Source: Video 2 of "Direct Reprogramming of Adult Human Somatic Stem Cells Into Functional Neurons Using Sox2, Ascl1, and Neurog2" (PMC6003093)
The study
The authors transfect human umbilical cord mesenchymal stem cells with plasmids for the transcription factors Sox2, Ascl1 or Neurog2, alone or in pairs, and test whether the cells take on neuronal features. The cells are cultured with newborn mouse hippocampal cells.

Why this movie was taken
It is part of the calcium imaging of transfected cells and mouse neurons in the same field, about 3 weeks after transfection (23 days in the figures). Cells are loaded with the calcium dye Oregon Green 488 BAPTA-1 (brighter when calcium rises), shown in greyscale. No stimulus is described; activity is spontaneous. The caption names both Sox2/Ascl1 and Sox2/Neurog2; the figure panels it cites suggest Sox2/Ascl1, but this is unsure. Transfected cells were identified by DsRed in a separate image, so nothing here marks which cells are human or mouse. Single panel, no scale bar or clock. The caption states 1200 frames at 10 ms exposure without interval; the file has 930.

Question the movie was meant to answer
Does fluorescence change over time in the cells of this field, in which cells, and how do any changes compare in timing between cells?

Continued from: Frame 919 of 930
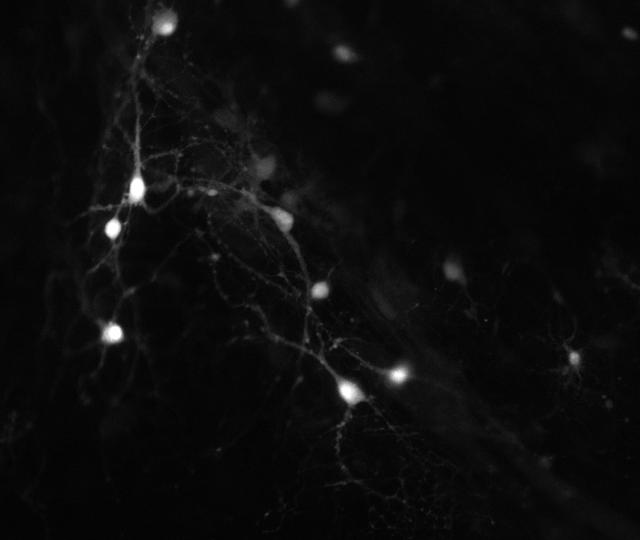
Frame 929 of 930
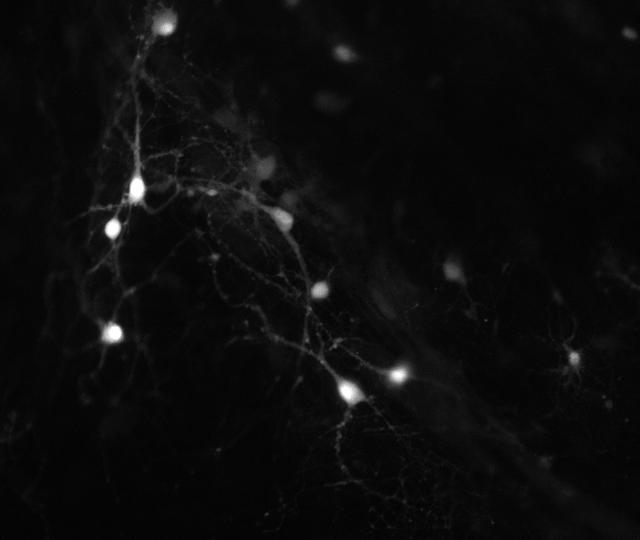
The responding cells end the recording while still clearing calcium. Over these last frames the changes are about a percent or less in the somata, because the interval is short, perhaps about 0.1 seconds at the stated exposure. The lower neuron's soma remains about 71% above its level at the start of the recording and the lower round cell about 76%, while the dendrites of the apical-dendrite neuron and the lower neuron, though faded to about half of their peak gain, are still well above rest. The recovery is therefore incomplete: the movie stops during the decay, so the full duration of the second event cannot be read.

Across the recording, most in-focus neurons go through at least one clear calcium rise, and several, including the cell at the far end of the apical dendrite, through two. The isolated small cell shows none, and it has served as a check that lamp, focus and bleaching stayed stable. The rises of different cells overlap, but they start at slightly different times, which fits synaptic recruitment without proving it. Nothing here shows which of these cells are human.

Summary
Spikes and synaptic input open calcium channels in neurons, and Oregon Green BAPTA-1 reports the calcium until pumps and exchangers remove it. Apart from small steps in a few beads from about frame 203, the co-culture stays quiet until about frame 239. A first event then loads one group of cells: the cell at the far end of the apical dendrite, an out-of-focus cell, the lower round cell, the round cell above it, the tangle neuron and the lower neuron's bright neighbour, with many beaded fine processes. It peaks near frames 300 to 330 in the faster cells and decays to about frame 730; some somata stay raised. A second, faster event begins in the same group near frame 733 and from frames 743 to 745 recruits the apical-dendrite neuron and the lower neuron, whose somata had stayed near rest. Their dendrites peak near frames 757 to 765 at more than double the resting signal, somata later, and all are still recovering at the end. A small third event near frames 867 to 897 stays in the first group. Real durations are uncertain.

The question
Yes, fluorescence changes clearly over time, in most in-focus cells. Somatic rises in the first event range from about 15% in the lower neuron's bright neighbour to about 60% in the far-end cell and nearly 100% in the out-of-focus cell. In the second, the lower neuron's soma gains about 90%, the lower round cell almost 80% and the tangle neuron about 50%; the apical-dendrite neuron's soma reaches the top of the display range, so its size is unknown. The tangle neuron's round neighbour gains about 10%, only in the second event. The isolated small cell and several blurred cells show no clear transient. The rises overlap but are not simultaneous: the far-end and out-of-focus cells start first in both large events, and the two large neurons join about ten frames after the second onset. This fits synaptic recruitment but does not prove it. Which cells are human or mouse cannot be judged, so coupling between species remains open.

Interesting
First, the same group leads both large events, while the apical-dendrite neuron and the lower neuron fire visibly only in the second. The beads that light up beside the lower neuron's dendrite before it responds are probably axonal varicosities, and may carry its input; I am moderately sure they belong to other cells and unsure that they drive it. Paired patch recordings, or blocking glutamate receptors, would test this. In other hippocampal cultures made to burst by transient magnesium removal, tetrodotoxin abolished spontaneous calcium transients and blocking AMPA receptors reduced bursting (PMC8167095).

Second, the dendrites of the two large neurons rise and fall faster than the lower neuron's soma. Their higher surface-to-volume ratio probably explains this; faster dendritic rises are known in cultured hippocampal neurons (PMC9795003). Raw traces from soma and dendrite with a somatic patch recording would test it.

Third, the lower round cell, the round cell above it and the tangle neuron keep a raised plateau while their processes clear. Sparse continued firing, slow extrusion or strong buffering could cause this, and I cannot choose. The isolated small cell's silence could mean a glial cell, an immature converted cell or a neuron without input. Matching DsRed, neuronal and glial staining to each trace, then depolarising with potassium, would separate these.

